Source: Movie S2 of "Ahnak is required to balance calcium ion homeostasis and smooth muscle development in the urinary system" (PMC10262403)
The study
The authors compare wild-type and Ahnak knockout mice, examining the developing kidney and ureter by histology, immunostaining, RNA sequencing and calcium imaging, to find out what Ahnak does there.

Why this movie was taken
It is part of a functional test of smooth muscle cells isolated from the proximal ureter and grown as primary cells. Cells were loaded with Fluo-4 AM, a calcium indicator dye (green, brighter when cytosolic calcium rises; the paper calls this signal GFP), and treated with CaCl2. This file is probably the Ahnak knockout cells; the companion movie shows wild-type cells. Single panel, one green channel, 512 by 512 pixels, 120 frames. The printed clock runs from 0 to 1 min 42.7 s, about 0.86 s per frame. The moment of CaCl2 addition is not stated, and no scale bar is shown.

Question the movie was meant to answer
Does the Fluo-4 signal in these ureter smooth muscle cells change around CaCl2 treatment, and if so when and where?

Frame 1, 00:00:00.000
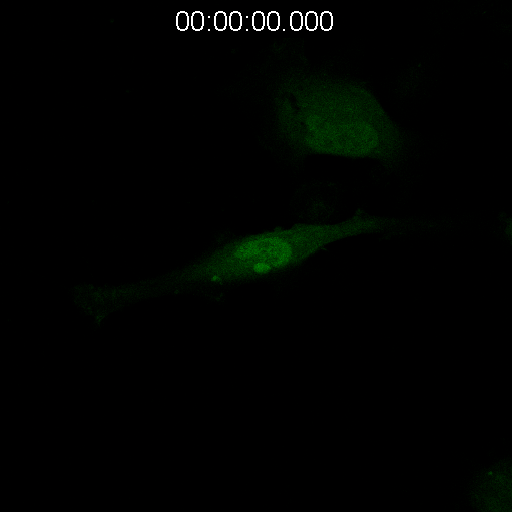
These smooth muscle cells come from the proximal ureter, where their kind squeezes urine toward the bladder in peristaltic waves. In intact ureter, depolarization opens L-type channels, calcium enters, and calmodulin activates myosin light-chain kinase so that myosin pulls on actin; pumps and exchangers then clear the calcium. Ahnak is a giant scaffold protein that, in heart muscle, binds the L-type channel's beta subunit, so its loss could plausibly alter entry. Adding CaCl2 steepens the inward calcium gradient and tests how much the cells admit through voltage-gated, store-operated or leak routes, and how well they remove it.

At time zero the cells look quiet, with dim, diffuse Fluo-4 and no local flash or wave, though one frame cannot establish a stable baseline. One cell keeps the spindle form of smooth muscle, with long tapering processes; its neighbour is broad and spread, and others are barely visible or cut off by the field edge. In both main cells the nucleus outshines the cytoplasm, probably because dye accumulates there and fewer organelles exclude it. A small bright body beside the spindle cell's nucleus may be a micronucleus or a dye-trapping compartment. Fluo-4 is not ratiometric, so the spindle cell's stronger signal could reflect loading or thickness rather than higher calcium.

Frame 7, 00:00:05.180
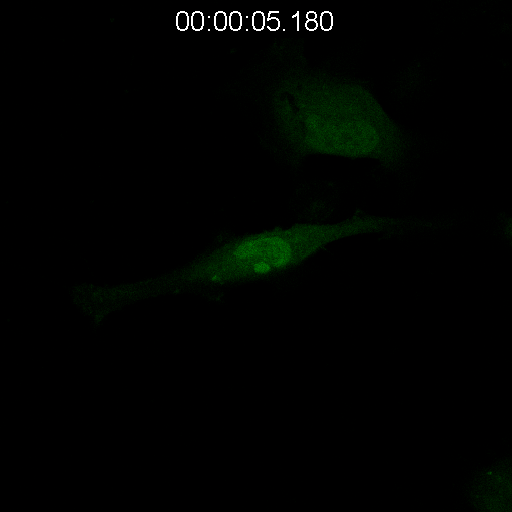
The cells are probably at rest through these first five seconds, since Fluo-4 shows no flash or travelling wave and no rise in the thick parts of the spindle cell or its broad neighbour. Calcium leaking in is probably being matched by plasma-membrane and SERCA pumps.

The signal is not quite still, however: both nuclei dim by 1 to 2%, while the spindle cell's long process and spread foot brighten by roughly 15 to 20%, as do the broad cell's thin margins. Opposite changes in thick and thin parts of two separate cells suit a small shift of the focal plane toward the dish better than calcium.

The spindle cell's ends hold their position, so there is no visible contraction. Silence fits what is known of the intact tract, where pacemaker cells near the renal pelvis drive the muscle [PMC9614935], though it does not depend on Ahnak status as far as this movie can show. Sparks lasting tens of milliseconds could be missed at this frame rate. Either CaCl2 has not yet reached the cells, or they have not yet responded.

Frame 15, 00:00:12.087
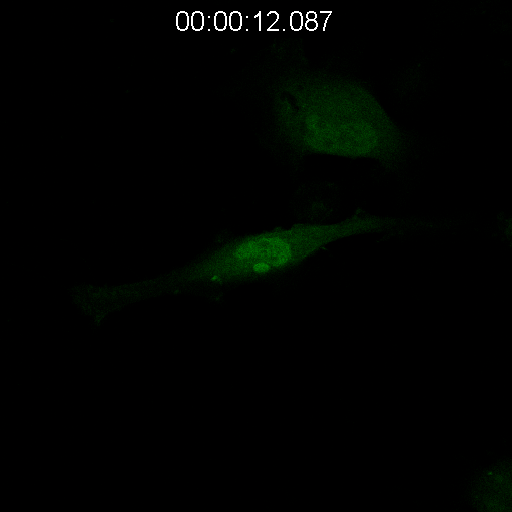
The quiet baseline ends here: from about 9 s Fluo-4 begins to climb in every cell at once. By 12 s the spindle cell's nucleus is about 5% above its low near 8 s, the broad cell's nucleus and the edge cell have gained 3 to 4%, and the faint cell between them has gained more. The broad cell's perinuclear cytoplasm also starts to rise. No wave crosses a cell, and the spindle cell does not shorten.

A simultaneous start in separate cells points to something reaching the whole dish, perhaps the CaCl2 addition. The companion movie, probably wild type, begins a much stronger rise at nearly the same clock time, which supports that guess.

Calcium entry is one explanation, but thin parts behave differently: the long process and foot peak near 8 to 9 s and then begin to dim. Since a rise shared through the cytosol should brighten them too, a focal shift caused by adding fluid probably contributes. The bright body beside the spindle nucleus changes little, as expected of a stable dye-holding structure.

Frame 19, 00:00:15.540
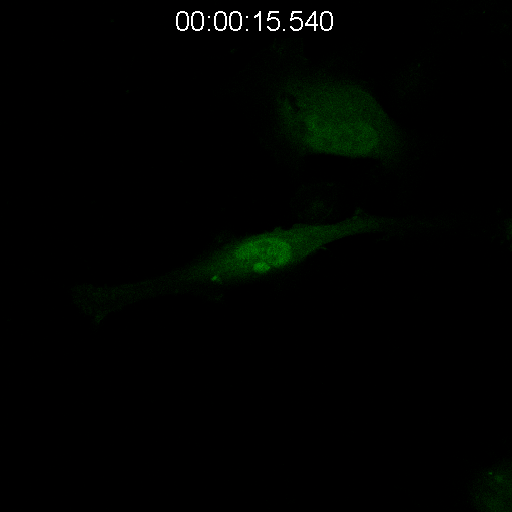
Fluo-4 keeps rising in the thick parts of all the cells. By 15.5 s both main nuclei are about 10% above their low near 8 s, the edge cell has gained nearly as much, and the faint cell between them over 20%. The cytoplasm beside the broad cell's nucleus rises too. If CaCl2 has arrived, this could be modest calcium entry outpacing clearance, with the nucleus following because calcium diffuses in through its pores, as in heart cells [PMC6373492].

The spindle cell's process and foot, however, have dimmed by about a fifth from their peak, and the broad cell's thin margins dim with them. A second granule also comes into view in the edge cell, and the pattern inside the nuclei changes. Calcium should not dim the thin regions or reveal new structures, so the focal plane is probably moving up into the cell bodies. That shift explains at least part of the rise; how much calcium lies beneath it cannot be read from this non-ratiometric dye. The spindle cell still keeps its length.

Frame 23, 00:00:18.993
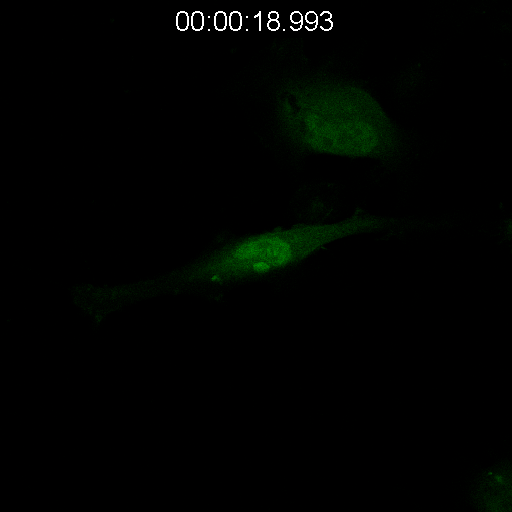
The rise in the cell bodies continues. By 19 s both main nuclei are about 16% brighter than near 8 s, the edge cell about 13%, and the cytoplasm just beside the broad cell's nucleus about 15%. The change is smooth and shared by separate cells, with no spark or wave, so if it includes calcium it looks like slow entry throughout the cells rather than release from one site.

The focal shift is also clearer. The edge cell's second granule is now distinct, the dark patches in the broad cell's nucleus, probably nucleoli, are better defined, and the spindle cell's process and the broad cell's thin margins are about a quarter dimmer than at 8 to 9 s. Sharper nuclei with fainter margins are what a plane moving up from the dish would show. A plain calcium rise would brighten the nucleus without redrawing it.

The spindle cell holds its length, so any calcium gained has not produced visible shortening.

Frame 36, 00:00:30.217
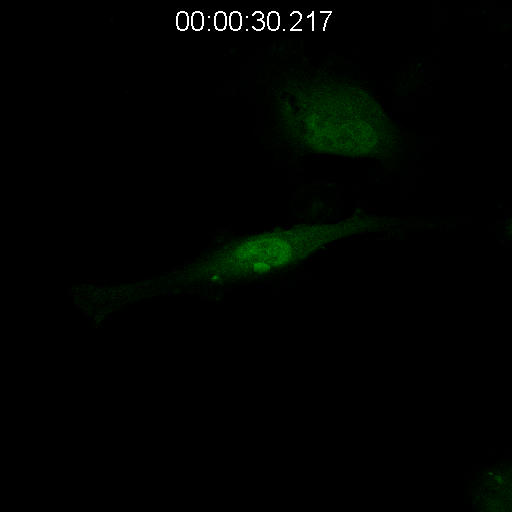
The cell bodies reach a plateau. Fluo-4 peaks in the spindle nucleus near 27 s, about 20% above its level at 8 s, and the broad cell's nucleus is about 24% higher by 30 s, with the edge cell close behind. No flash or wave appears, and the spindle cell keeps its length and tapered ends.

From about 24 s the thin parts reverse: the spindle cell's process and foot, and the broad cell's margins, brighten back toward their level near 8 s. The nuclei do not give back their gain in return. A single focal movement up and back should have dimmed them again, so focus may not explain everything, and a modest calcium rise held by slightly greater entry is possible. Yet the edge cell's second granule and the altered nuclear pattern remain, so the plane has not simply returned.

Without a second, calcium-insensitive dye these cannot be separated, and the size of the rise cannot be credited to Ahnak status.

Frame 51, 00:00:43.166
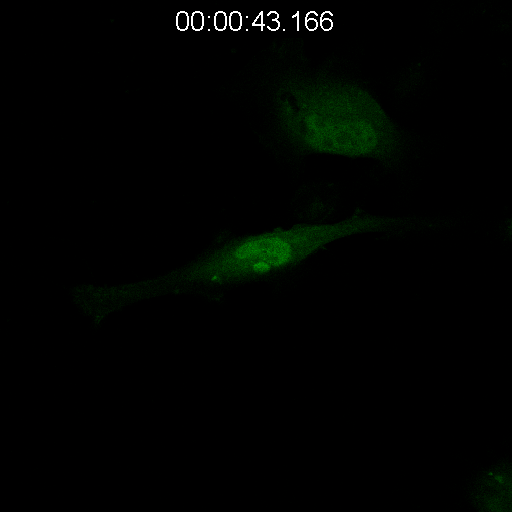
The cells hold the brighter plateau they reached by 30 s. At 43 s the two main nuclei remain about 18 to 23% above their level near 8 s, and the edge cell about 17%. Fluo-4 shows no flash, wave or further climb in the cell bodies, and the spindle cell neither shortens nor retracts its processes. If part of the step is calcium, entry and clearance have settled into a new balance rather than producing a spike.

The thin parts brighten to a second peak near 35 to 38 s and then ease, in the spindle cell's process and in the broad cell's margins alike. Such matched movement in two cells again suits a drifting focal plane better than local calcium. The bright body beside the spindle nucleus also gains several percent over the same seconds, as an out-of-plane structure coming into focus would.

The dark patches in the broad cell's nucleus stay in place, which supports their being nucleoli. There is still no marked time of CaCl2 addition against which to score the plateau.

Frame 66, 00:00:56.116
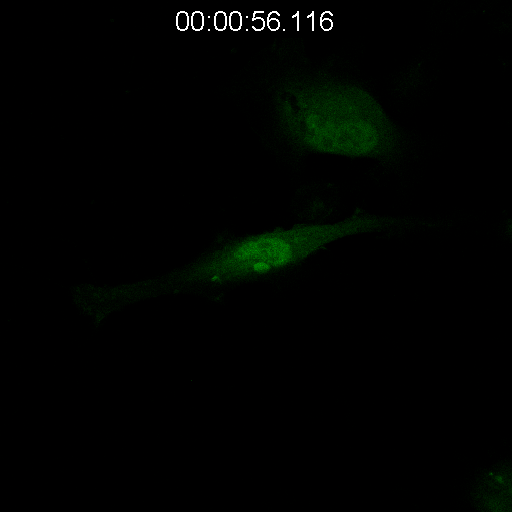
The plateau persists through 56 s. Both main nuclei, the edge cell and the cytoplasm of the broad cell stay within about 3% of their values at 43 s, so Fluo-4 reports neither a new calcium rise nor a quick recovery. There is no flash or wave, and the spindle cell keeps its length and processes. Calcium entry and removal therefore probably remain in balance.

The nuclei keep their contrast with the cytoplasm, which argues against any selective nuclear change. The main movement is again in the thin parts: the spindle cell's process dips by about 10 to 15% until near 52 s and then starts back up, with the broad cell's margins dipping too. This shared fluctuation is best read as small focal drift. A calcium change in one process would have no reason to appear at the same moment in a separate cell.

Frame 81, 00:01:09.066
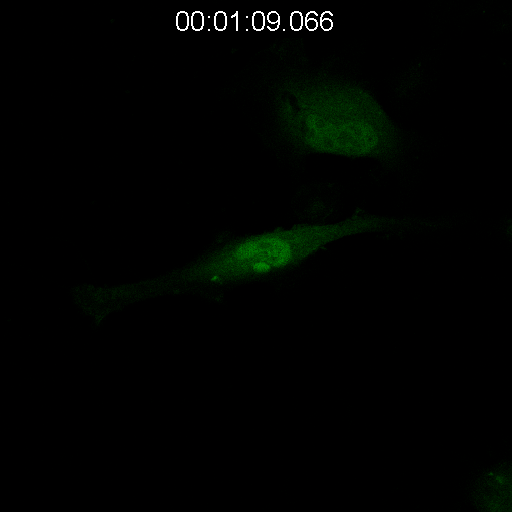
The cell bodies begin a slow decline from their plateau. Between 56 and 69 s the nuclei, the broad cell's cytoplasm and the edge cell each lose about 1 to 3% of their Fluo-4 signal, with no flash, wave or renewed rise. A small loss shared by nucleus and cytoplasm suits dye bleaching, or slow clearance of calcium if the plateau contained any. The nuclei keep their contrast with the cytoplasm, so the loss is not a selective nuclear one.

The thin process and the bright body beside the spindle nucleus brighten briefly near 60 to 63 s and then ease, together with the broad cell's thin margins, which again points to focus.

The spindle cell keeps its length and fine side projections, with no visible contraction. The two readings of the decline would separate if the fade stopped once resting calcium was restored, or continued steadily as bleaching should.

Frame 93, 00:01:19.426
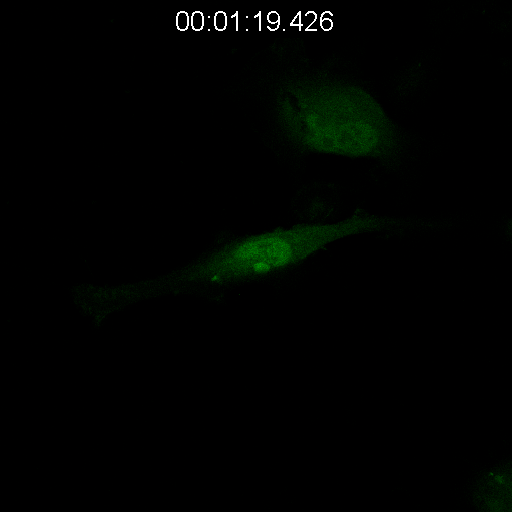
The slow decline continues through 79 s. Both main nuclei lose a further 2 to 3%, the broad cell's cytoplasm about as much, and the edge cell about 2%, with no flash, wave or rise. The nuclei still stand out from the cytoplasm as before. Bleaching or gradual calcium clearance could each produce this pace.

The spindle cell's thinner parts fade faster: its long process loses about a fifth, its foot a little over a tenth, and the cytoplasm of its tapering shoulders and the bright body beside its nucleus about 5 to 6%. The broad cell's thin margins fade as well. Bleaching and calcium clearance should dim thick and thin parts more nearly in proportion, so a focal plane drifting away from the dish probably adds to the loss there. The spindle cell's ends stay anchored without visible shortening, and nothing suggests calcium entry.

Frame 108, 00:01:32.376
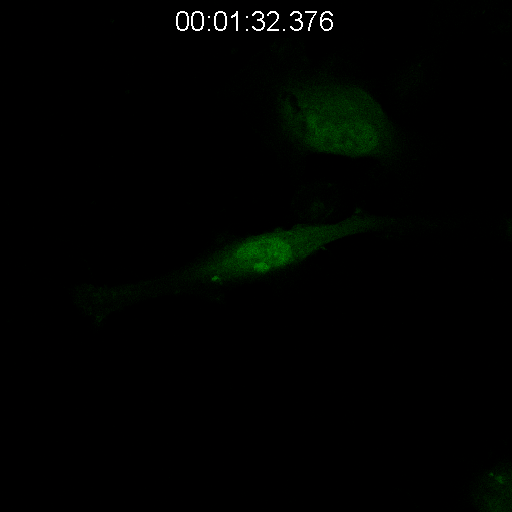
The cell bodies go on fading slowly to 92 s, with Fluo-4 in both main nuclei, the broad cell's cytoplasm and the edge cell down another 1 to 4% and no flash or wave. The nuclei remain above their level near 8 s, by roughly an eighth. Bleaching, or slow clearance of any calcium gained earlier, fits this steady loss. The cells still hold their dye, which suggests intact membranes, since a leaky cell would lose Fluo-4 or flood with calcium.

The spindle cell's process and foot fade further and reach their dimmest level of the movie so far near 90 s, before the foot edges upward in the last frames. The broad cell's margins are also at their dimmest, so focal drift probably accounts for this low point. The dark patches in the broad cell's nucleus stay in place, and the spindle cell neither shortens nor pulls in its ends.

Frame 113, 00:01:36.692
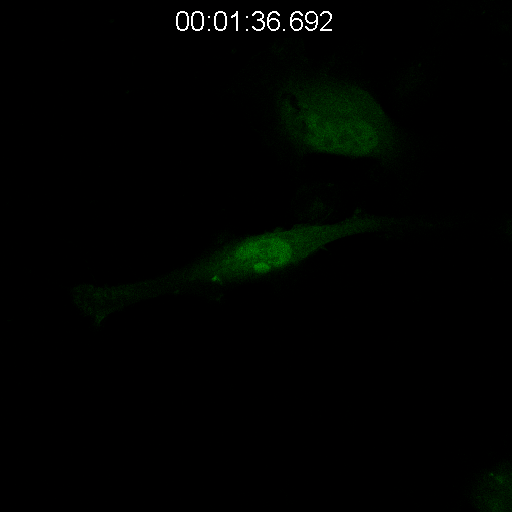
The spindle cell starts a local Fluo-4 rise at its spread, probably adherent foot. From about 93 s the foot brightens, gaining over half by 97 s and passing every earlier level, and the increase moves into the long process, reaching sections nearer the cell body later. A calcium rise beginning at the foot is the likeliest reading. In arterial smooth muscle, Orai1, a store-operated channel subunit, gathers at the tips of leading-edge protrusions [PMC8095186], so local entry there is plausible, as is release from stores.

Focus plays a smaller part. The broad cell's thin margins and the spindle cell's opposite process also brighten, but much less, and both nuclei go on fading. A focal shift shared by the field does not explain why this one foot gains most or why the change is staggered along its process. The foot's pattern stays the same as it brightens, as expected if calcium raises the dye signal within it.

The cytoplasm around the nucleus shows no matching rise, and the foot does not retract.

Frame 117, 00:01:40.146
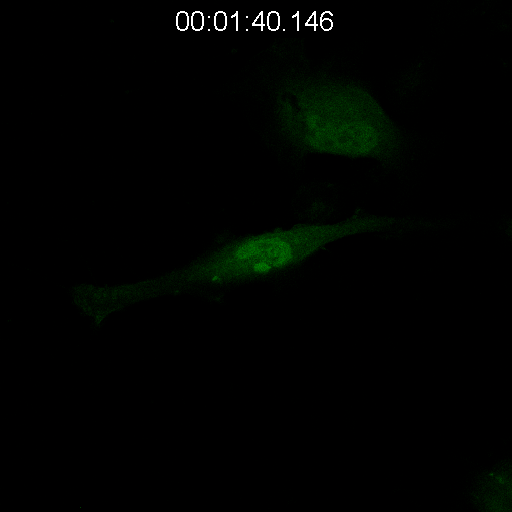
The calcium-like rise keeps growing in the foot and spreads along the spindle cell's process toward the body. By 100 s the foot is about 90% brighter than at its low near 90 s, and the middle of the process has nearly caught up in relative terms, having lagged it by a second or more. The gain shrinks as it nears the cell body, which fits calcium diffusing while buffers and pumps remove it; a fully regenerative wave would be expected to keep its strength.

The spindle and broad nuclei dim slightly, and the edge cell's second granule fades, so the focal plane is probably moving back toward the dish at the same time. That brightens thin parts in both cells, but by much less than this foot and process. A local change in the foot's height cannot be fully excluded.

The foot stays anchored and the cell keeps its length, so the rise has not produced visible contraction. Nor does it amount to a response throughout the cell: the perinuclear cytoplasm has not joined it.

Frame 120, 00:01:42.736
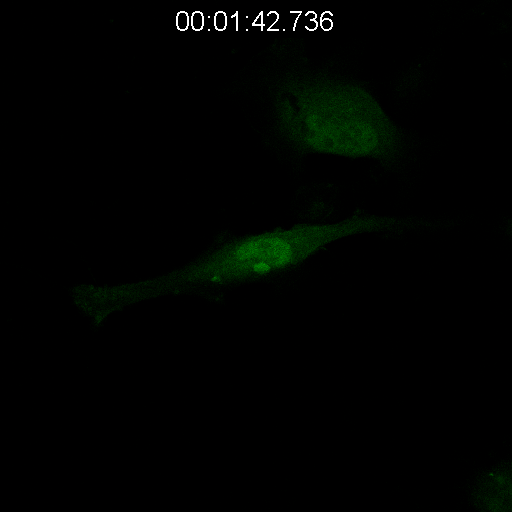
The spindle cell ends the movie with its foot and long process about twice as bright as near 90 s and still brightening slightly. Other thin regions gain only about 35 to 40% over the same time, probably from focus, leaving a large excess in this foot. That excess advances about two nuclear lengths in roughly 4 s, weakens, and disappears near the cell body. A local calcium rise spreading by diffusion is the likeliest cause; local lifting or settling of the foot is a weaker alternative. The nucleus and the other cells do not join it, and the cell does not shorten.

Across the movie, then, the cells are not silent. All brightened together from about 9 s, by about 20% in the nuclei, with focal shift and perhaps modest calcium entry mixed, and then faded slowly. The foot responded late and alone. If CaCl2 arrived near 9 s and these are knockout cells, the weak early rise would fit reduced entry, perhaps through poorly supported L-type channels. Showing that needs the addition time, confirmed genotype, a calcium-insensitive reference dye and a high-potassium or ionophore control.

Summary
In intact ureter, smooth muscle contracts when depolarization opens L-type channels: entering calcium binds calmodulin, myosin light-chain kinase is activated, and pumps and exchangers then restore rest. Added CaCl2 should steepen the inward gradient, so Fluo-4 would report any entry that outpaces clearance.

Two changes stand out. From about 9 s all the cells brighten together, and by 25 to 35 s the spindle and broad nuclei are about 20% above their starting level, with a smaller gain in nearby cytoplasm. A slow fade follows. Thin margins dim as the nuclei first brighten, nuclear patterns change, and a second granule appears in the edge cell, so a focal shift explains part of this; modest calcium entry may explain the rest.

From about 93 s the spindle cell's spread foot brightens to twice its level at 90 s, and the rise moves along the process toward the body, weakening before it arrives. This is probably a local calcium rise. No cell shortens visibly, and sparks lasting tens of milliseconds could be missed.

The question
The Fluo-4 signal does change. The first change begins near 9 s in every cell, is strongest over nuclei and thick cytoplasm, and is only partly attributable to calcium. The second begins near 93 s in one foot and process, well above the 35 to 40% gain that other thin regions show at the same time.

The companion movie, probably wild type, starts a rise at 6 to 7 s that reaches about 45% in its cell body by about 20 s and returns to within about 10% of its start by the end. The similar onset suggests CaCl2 was added within the first 9 s of both movies, though neither marks it. The weaker early rise here agrees broadly with the paper's statement that knockout cells do not respond, but the companion's thin parts also dim at onset, so focus affects both. One field per movie, without confirmed genotype or a positive control, cannot tie the difference to Ahnak loss.

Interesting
1. The late rise starts at an adherent foot and covers about two nuclear lengths in roughly 4 s while fading. Orai1 gathers at the tips of leading-edge protrusions in arterial smooth muscle [PMC8095186], so local entry is a reasonable guess. Confidence is moderate, because a change in the foot's height could mimic part of it. A longer recording with a calcium-insensitive dye, and an Orai blocker, would test it.

2. The spindle cell carries a compact bright body beside its nucleus throughout. It could be a micronucleus, implying a chromosome segregation error in culture, or a dye-trapping compartment. DNA and lamin staining would decide, and counts in both genotypes would show whether it matters.

3. Two neighbouring cells differ in form, one spindle-shaped and one broad with dark, vacuole-like spaces. They might represent contractile and synthetic smooth muscle states, or the broad cell might be a fibroblast or stressed. Its meaning is a guess. Staining for smooth muscle myosin and calponin, paired with high-potassium calcium responses, would test whether form predicts channel function.

